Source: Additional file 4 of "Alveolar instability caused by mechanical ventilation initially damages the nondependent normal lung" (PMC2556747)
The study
The authors ventilate anaesthetised adult Sprague–Dawley rats with an open chest at high inspiratory pressure (control pressure 45 cmH2O, 20 breaths/min). They film alveoli just under the lung surface, and test how lung position (dependent, i.e. lower, or nondependent, i.e. upper) and positive end-expiratory pressure (PEEP, 3 or 10 cmH2O) affect them.

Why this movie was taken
It shows the high-PEEP condition (10 cmH2O) 90 minutes after the start of this ventilation, the last timepoint. The caption does not say whether the lung is dependent or nondependent. It is a single-panel colour video by in vivo epi-illumination microscopy, with no fluorescent marker. A coverslip is held on the pleural surface by gentle suction. The paper gives a field of 1.22 × 10^6 µm² and filming over five breaths per field; at 20 breaths/min one breath takes 3 s. The frame interval, any cropping and the number of breaths in this file are not stated. No clock or scale bar is visible in the supplied frames.

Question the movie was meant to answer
How do the size and shape of the alveoli behave between inspiration and expiration after 90 minutes of this ventilation with high PEEP?

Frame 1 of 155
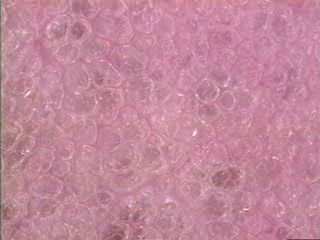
The alveoli just under the pleura are open and air-filled at this instant, packed wall to wall across the field. Their rounded to polygonal outlines stand out because light reflects and refracts where air meets wet tissue. If the file shows the full stated field, many are roughly 100 µm across. Each is a thin-walled sac whose septa carry capillaries; blood there and in deeper tissue probably gives the background its tone, and the more strongly coloured bands between some groups are probably small vessels or thicker septa.

Elastic fibres and surface tension pull alveoli inward, airway pressure holds them open, surfactant lowers surface tension most as they shrink, and shared septa let neighbours brace one another. In other studies, loss of surfactant or flooding lets alveoli collapse at expiration and pop open at inspiration, straining their walls. The movie asks whether 10 cmH2O of end-expiratory pressure still prevents that after 90 minutes of inflation to high pressure.

Alveolar size is uneven here, and a few darker sacs lie among paler ones, perhaps because of differences in depth or air content. I see no large airless patch, but one frame cannot reveal the breath phase or stability.

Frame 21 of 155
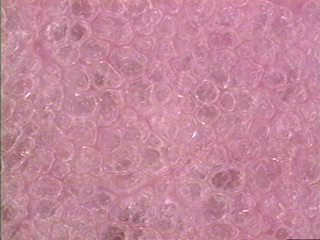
The subpleural alveoli hold their size, shape and neighbours over this interval: the paired dark sacs beside the vessel-like band, the ring-shaped cluster near mid-field and the large dark sac below it keep essentially the same outlines, and none visibly closes or pops open. The crisper walls probably reflect the recording sharpening rather than extra air.

Steady outlines mean that the inward pull of elastic fibres and surface tension is balanced by airway pressure and bracing from shared septa. Because the frame interval is unstated, the stretch could fall within a pause of the breath, at either low or high pressure, or could include pressure changes these alveoli barely follow. Coverslip suction may also restrain the surface. Stability across a full breath is therefore not yet shown.

The dark sacs also persist, so their tone is probably a lasting local feature, such as depth or content, rather than a passing state of inflation.

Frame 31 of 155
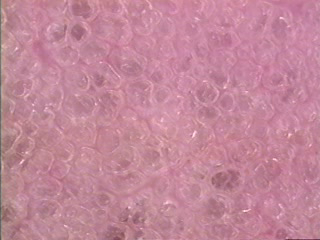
The subpleural alveoli stay open and motionless for most of this interval; then, at its end, the lung surface begins to move. The paired sacs, the ring-shaped cluster and the large dark sac keep their neighbours and shift together by only about three hundredths of an alveolar width, while the spacing between them closes by about 0.2 percent. No sac closes or opens.

The walls soften quite abruptly with this first movement. A pressure change reaching the pleura through the shared septa would move and tilt them in just this way, so the softening is probably motion of the tissue, although video compression of a moving scene adds to it. The heart or a slip under the coverslip could also start such a shift.

The long still stretch before it fits a pause at steady airway pressure, since the septa neither crept nor stretched. If these sacs were at end-expiration, 10 cmH2O was keeping them open; if at end-inspiration, their stability is still untested.

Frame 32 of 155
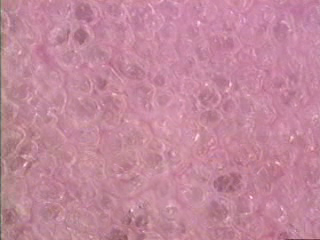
A breath is probably now inflating the lung: the subpleural sheet lurches sideways by about a fifth of an alveolar width within one frame, and its alveoli stay open with the same neighbours. The paired sacs move farthest and the large dark sac least, because the sheet also draws together, by about half a percent along the line between them and by about one percent in area over the field. That is small but well above the scatter seen at rest.

The tissue also begins to lose a little of its blood tone. In the study's unstable low-PEEP movie, such blanching starts exactly when collapsed alveoli pop open, which marks inspiration there; the same sign here favours inspiration. Rising alveolar pressure squeezing septal capillaries is the likely cause.

Why the surface should draw together while the lung fills is not obvious; restraint by the coverslip, or a change of septal angle, may contribute. Several sacs near the vessel-like band lose their bright rims but keep their darker interiors, so their walls are more likely blurred by motion or tilted than collapsed.

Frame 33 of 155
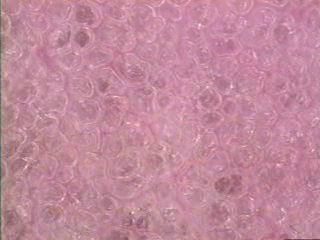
The lung is probably still inflating: the subpleural sheet slides on by about a tenth of an alveolar width in the same direction, draws together slightly more, and visibly loses blood tone, while its alveoli stay open. The blanching is field-wide and is the clearest change so far, as expected if rising alveolar pressure is pressing blood out of the septal capillaries. In ventilated rabbits with injured lungs, fewer subpleural microvessels are perfused at inspiration than at expiration when driving pressure is high (PMC11618265).

The bright rims near the vessel-like band return around the same dark interiors as the movement slows. This strengthens the view that those walls were only blurred or tilted: collapse and reopening should have changed the sacs' outlines or tugged on their neighbours.

Shared septa and pleura carry the sacs as a coupled sheet. A heartbeat or slip could also move it, but neither would readily explain blanching of the whole field.

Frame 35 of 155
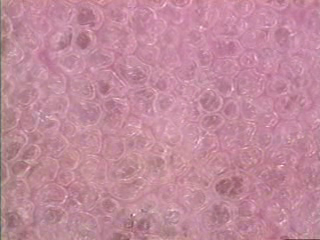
The lung surface keeps following the probable inflation: the sheet slides by slightly more than a tenth of an alveolar width over two frames, draws together further and continues to blanch, and its alveoli remain open. The paired sacs, the ring-shaped cluster and the large dark sac move together, but the paired sacs and the large dark sac come about 0.4 percent closer. Since movement began, the area of the sheet has shrunk by about two and a half percent.

Blanching lags the movement: most of the shift has already happened, while the blood tone has covered only about half of its fall towards the value it approaches here if the trend holds. Blood has to drain from capillaries through narrow vessels, so a short delay is expected when alveolar pressure rises quickly.

Rims are clearer than at the first lurch because the tissue is moving more slowly. The sacs' positions show no sudden opening, so this is not recruitment.

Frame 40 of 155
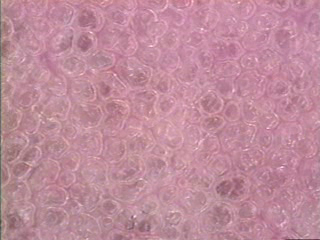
The lung is probably being held near full inflation: the surface creeps by less than a tenth of an alveolar width over five frames, far more slowly than when it first moved, and the sheet draws together only about 0.3 percent more in area. Its alveoli stay open. A fast move followed by decaying creep is what viscoelastic tissue should do as it approaches balance with a steady airway pressure.

Blood tone keeps falling throughout the field, so the capillaries are still emptying after most of the movement is over. The two sacs just below the pair, beside the vessel-like band, look greyer for this reason: less blood in and around their walls, rather than more or less air. They also become more clearly outlined as the tissue slows, and the neighbouring sacs make no room for them, so they have not newly opened.

Slow slip under the coverslip could add to the creep, but would not drain blood from the whole field.

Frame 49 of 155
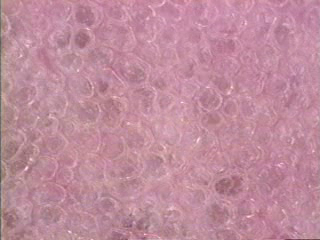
The breath turns at the end of this interval: expiration probably begins, and the subpleural lung recoils. Through frame 47 the sheet creeps on and blanching reaches its maximum, as the tissue settles under held pressure. Then it reverses, moving back by about a fifth of an alveolar width in two frames. The paired sacs, the ring-shaped cluster and the large dark sac stay open and keep their neighbours.

The sheet also spreads again, regaining most of the area it had lost, with the pair moving about 0.7 percent away from the large dark sac. Blood tone starts to return at the same moment, as it should when alveolar pressure falls and septal capillaries refill. The reversal of all three changes together fits ventilation, not slip under the coverslip.

The inflated phase lasted about 17 frames. Many rims fade during the fast recoil, but no neighbours are drawn inward, so motion, tilt or video compression explains this better than collapse.

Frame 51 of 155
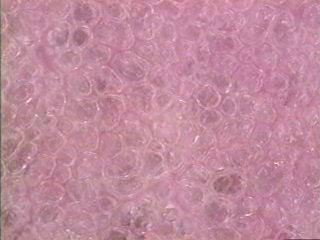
The lung continues to recoil as airway pressure probably falls: the subpleural sheet slides back by a little over a tenth of an alveolar width and spreads by a further two-thirds of a percent in area, and its alveoli stay open. The paired sacs move slightly farther than the large dark sac because the sheet is spreading between them, by about 0.4 percent.

Blood tone returns quickly over the whole field, so capillaries that were squeezed during the inflated phase are refilling while the tissue is still moving. That couples perfusion of these septa to the ventilator's cycle, even though the alveoli themselves change little in outline.

Rims that had faded return around the sacs, including the two below the pair and those beside the ring, without neighbours yielding space. Motion, tilt or compression hid those walls; they did not collapse at the release of pressure, which is when unstable alveoli close.

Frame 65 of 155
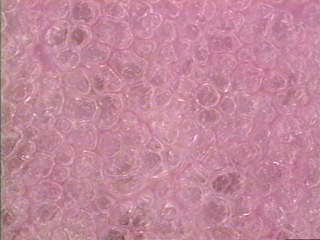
Expiration is probably running to its end: the subpleural sheet creeps back by less than a tenth of an alveolar width, mostly early, then lies still, with its alveoli open. The sheet has spread to its former area within about a tenth of a percent, so the inward drawing of the inflated phase was reversible.

Blood tone recovers more slowly than the tissue moves. The shape of the sheet is almost restored a few frames into the interval, whereas the capillaries go on refilling for about ten frames more. Airway pressure can drop at once, but blood has to flow back in.

The recoil is incomplete in one respect. Sideways displacement has been undone along one axis, but along the other the tissue rests about a fifth of an alveolar width from where it lay before the breath. Slip beneath the coverslip probably explains this. Rims sharpen as motion stops, including that of a small sac wedged below the vessel-like band; its neighbours make no room, so this is not recruitment.

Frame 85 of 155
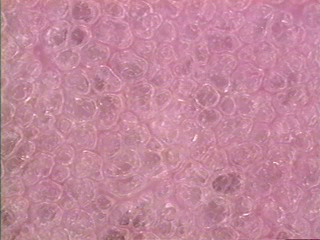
The subpleural alveoli are holding what is probably the end-expiratory state: over this interval they neither inflate, deflate, close nor open, and the surface has stopped moving. The paired sacs, the ring-shaped cluster and the large dark sac keep their positions and spacing to within a few hundredths of a percent, and blood tone settles at its resting value, so the capillaries have finished refilling. A few small central rims look fainter, but neighbours have not moved in to fill space.

This is the phase in which unstable alveoli would be closed. In the study's low-PEEP movie of nondependent lung, the same long, blood-rich phase shows broad airless areas; none appears here. The sacs stay open at the lowest pressure of the cycle, as expected if 10 cmH2O and the bracing of shared septa outweigh surface tension and elastic recoil.

The tissue still lies about a fifth of an alveolar width from its earlier rest, without creeping home, which fits a surface that slipped and held under the coverslip.

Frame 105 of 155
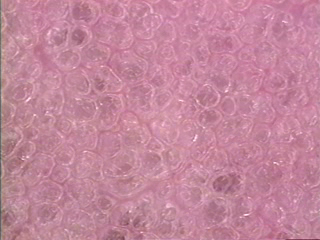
The subpleural alveoli remain open and still, probably through the end-expiratory pause: none visibly inflates, deflates, closes or opens. The paired sacs, the ring-shaped cluster and the large dark sac keep their spacing within a few hundredths of a percent, and the whole field shifts by only about two hundredths of an alveolar width. Some septa near mid-field look clearer partway through, but the sacs they separate do not change size, so this is probably image refinement.

Blood tone is steady, so the septal capillaries stay filled as long as airway pressure stays low.

The length of this pause fits a ventilator. Other movies of the study repeat every 90 frames, one 3 s breath at 20 breaths/min and 30 frames per second; on that clock the next inflation is not yet due. Slow collapse, if it were happening at this pressure, would have had more than a second to show. It has not.

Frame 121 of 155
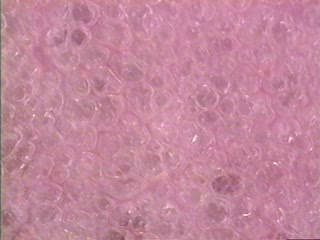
The subpleural alveoli rest for most of this interval, then the lung surface begins to move again at its end, probably with the first rise of pressure in a new breath. Up to frame 119 the paired sacs, the ring-shaped cluster and the large dark sac hold their spacing and the tissue keeps its blood tone. By frame 121 they have shifted together by about four hundredths of an alveolar width, the sheet has drawn together by about 0.3 percent in area, and the field has lost a trace of blood tone.

The walls soften abruptly across much of the field with this movement, as they did at the start of the previous slide 90 frames earlier, which is one 3 s breath at 30 frames per second. Many rims fade between the vessel-like band and the nearby field edge, but surrounding sacs are not drawn inward, as they should be if so many alveoli had collapsed together.

So these alveoli have stayed open through a whole end-expiratory pause.

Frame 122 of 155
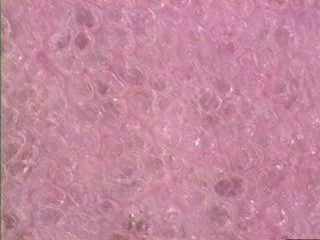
The lung is probably inflating again: the subpleural sheet lurches by about a fifth of an alveolar width in one frame, in the direction of the first slide, while its alveoli stay open. The paired sacs move farthest and the large dark sac least, and the sheet draws together by about half a percent between them and over one percent in area, as at the start of the previous breath.

This comes 90 frames after that start, exactly one 3 s breath at 30 frames per second, and the tissue is again blanching. A rat heartbeat would recur far more often, and random slip would not keep this time or empty the capillaries. The ventilator is therefore the likely driver.

Rims fade beyond the vessel-like band, but neighbours are not drawn in, so motion or compression explains this better than collapse. The alveoli have now passed through one whole cycle without closing, and returned at rest to the same size within about two percent. Coverslip suction may help restrain them.

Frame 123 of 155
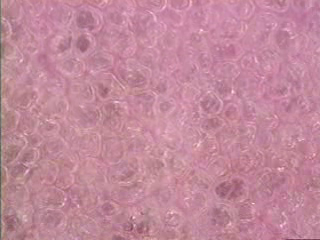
Inflation probably continues: the subpleural sheet slides on by about a tenth of an alveolar width, roughly half the previous step, draws together a little more and blanches sharply, while its alveoli stay open. The paired sacs, the ring-shaped cluster and the large dark sac keep their neighbours.

The blood tone falls most in this frame, one frame after the largest movement, as it did in the previous breath. A pressure that first moves the pleura and then empties the septal capillaries would give this order.

Some rims reappear within this step, including those of the two sacs below the pair. Blurring by motion or compression therefore explains their fading better than collapse and reopening, which should have tugged on neighbours.

A lurch, a smaller step and then blanching repeat the sequence of 90 frames earlier, so these septa answer each ventilator breath in the same way.

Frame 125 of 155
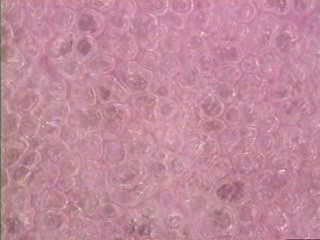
The subpleural alveoli stay open as the probable inflation goes on: the sheet slides by slightly more than a tenth of an alveolar width over two similar steps and draws together by a further half percent or so in area. The paired sacs and the large dark sac come about 0.3 percent closer. Shared septa and pleura therefore transmit both a pull and a slight in-plane contraction.

The field keeps blanching, so capillary blood is still being displaced. The sheet has by now lost about two and a half percent of its area since this breath began, the same as at this point of the previous breath.

Rims remain soft in places and do not sharpen all at once. A small sac beside the vessel-like band becomes easier to see, but the sacs around it make no room, so recruitment is unlikely; a changing septal angle or image refinement is likelier.

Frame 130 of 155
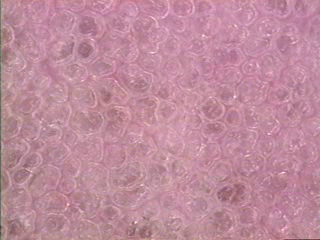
The lung is probably approaching full inflation and settling there, with its alveoli open. The paired sacs, the ring-shaped cluster and the large dark sac creep together by slightly more than a tenth of an alveolar width over five frames, slower with each frame, and the sheet draws together by a further 0.4 percent in area. A fast move followed by decaying creep is what viscoelastic tissue should do as it nears balance with airway pressure; slow slip beneath the coverslip may add to it.

The whole field goes on blanching after the movement has slowed, so capillaries empty later than the tissue shifts. The interiors of the two sacs below the pair look greyer for that reason, as they did 90 frames earlier, and not because they have opened.

Septa become clearer as the tissue slows. Surrounding sacs yield no space, which argues against recruitment.

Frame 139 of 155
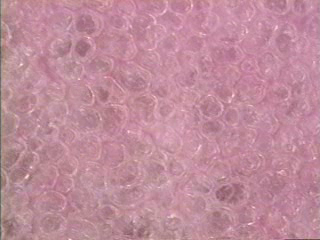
Expiration probably begins at the end of this interval: the lung surface, which had been creeping slowly to frame 137, recoils by frame 139, and its alveoli stay open. The paired sacs move back by about a fifth of an alveolar width and the large dark sac by rather less, because the sheet spreads between them by about 0.8 percent. Blood tone, at its lowest just before the turn, starts to return.

This repeats the turn at frame 49, 90 frames later, so the cycle is now clear: about 17 frames of inflation with blanching and slight in-plane contraction, then about 73 frames of release and rest. The spreading is part of deflation at this surface, odd as that seems, and does not contradict the phases. The surface pulled flat under a coverslip need not follow the volume of the lung beneath.

Rims fade in the fast recoil without neighbours being drawn inward, so motion or compression explains this better than collapse. The release of pressure is when unstable alveoli close, and none visibly does.

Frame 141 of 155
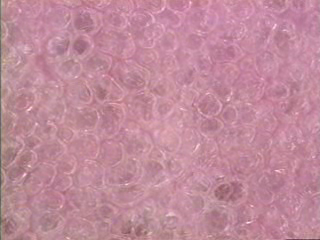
The lung goes on recoiling: the subpleural sheet slides back by about a tenth of an alveolar width over two frames and spreads by a further two-thirds of a percent in area, and its alveoli stay open. The paired sacs move away from the large dark sac by about 0.4 percent. This matches frame 51, 90 frames earlier, so the spreading is a true, repeatable part of the release, and the smaller movement of the large dark sac simply reflects it.

Blood tone returns over the whole field as the septal capillaries refill, again a little behind the movement. These septa are thus emptied and refilled with each breath, while the sacs they enclose remain open.

Rims return around the sacs below the pair while a few elsewhere soften. Neighbours neither yield space nor fall inward, so changing tilt, focus or compression fits better than recruitment or collapse.

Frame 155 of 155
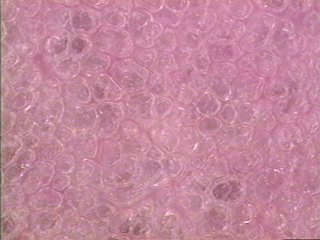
Expiration is probably settling into its pause: the subpleural lung creeps back by about a tenth of an alveolar width or less, mostly early, and its alveoli stay open. The sheet has regained its area to within about a quarter of a percent, and blood tone returns to its resting value as the capillaries refill. Rims sharpen as the tissue slows, without neighbours yielding space, so this is not recruitment.

The tissue again fails to go all the way home: it lies about two-fifths of an alveolar width from its rest before this breath. Repeated slip beneath the coverslip is the likeliest reason.

No sac has closed or reopened at either inflation or either release. End-expiratory pressure, surfactant and shared septa probably keep them open. The small size change may also reflect coverslip suction, or alveoli already stiffly distended while ducts or deeper lung take the volume. Nor does stability prove absence of injury: capillaries that empty at every inflation are being loaded in a way alveolar outlines do not show.

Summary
Subpleural alveoli balance airway pressure against elastic and surface recoil, while shared septa link neighbouring sacs and carry the capillaries. Here the sacs stay open and air-filled throughout two inflations. Each inflation starts near frames 31 and 121, moves the lung surface by about half to two-thirds of an alveolar width, and turns near frames 47–48 and 137–138. The 90-frame period equals one 3 s breath at 30 frames per second, and other movies of the study have the same period.

Three changes run together. The sheet slides and then recoils. It draws together by about three percent in area and spreads again. The tissue blanches over the whole field and regains its blood tone, a few frames behind the movement. Frames 29, 46, 84, 136 and 155 show this. The recoil is incomplete: by frame 155 the followed sacs lie about two-thirds of an alveolar width from where they began.

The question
This movie answers it well for these alveoli. Between the long resting phase (frames 1–30, 65–119) and the short inflated phase (frames 32–47, 122–137), they keep their neighbours and stay open, and none convincingly closes or reopens. Mean area is about three percent smaller in the short phase. Individual sacs vary, mostly from about ten percent smaller to four percent larger, and the same sacs change the same way in both breaths, so shape does change slightly. Return to rest is within about two percent.

The short phase is probably inspiration: in the study's low-PEEP movie of nondependent lung, the tissue blanches in the same short phase while collapsed alveoli pop open. One reservation is that it lasts only about 17 of 90 frames, whereas a closely similar protocol set inspiration to expiration at 1:2 (PMC2206429). Suction matters: in earlier work cited there, alveolar area changed by 1.1 percent per breath with suction and 8.3 percent without. That low-PEEP movie shows the instability absent here, but the low-PEEP dependent lung is described as stable, and the position of this lung is not stated, so one movie cannot credit PEEP alone.

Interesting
1. The septa blanch with every inflation and refill afterwards. High alveolar pressure probably squeezes blood from the capillaries. I am confident of the blanching, because the border strip beside the lung image keeps its tone; the cause is inferred. In injured rabbit lungs, high driving pressure strengthens such on–off flow and goes with capillary damage (PMC11618265). A labelled plasma tracer with airway pressure recorded would test it.

2. The surface draws together while the lung presumably fills. The contraction is measured in both breaths, and unequally by direction in the second, so a change of magnification alone is unlikely. The coverslip ring, septal tilt or expanding ducts could cause it. A review describes confocal work in which pressures above 30 cmH2O gave more but smaller alveoli (PMC7105828). Three-dimensional imaging with and without suction would separate these.

3. The surface does not return fully after each breath, and shifts farther after the second. Slip under the coverslip is the likely cause, as the study's dependent-lung movie also creeps from breath to breath, but a drift of resting volume is not excluded. Pleural landmarks outside the suction area would tell.

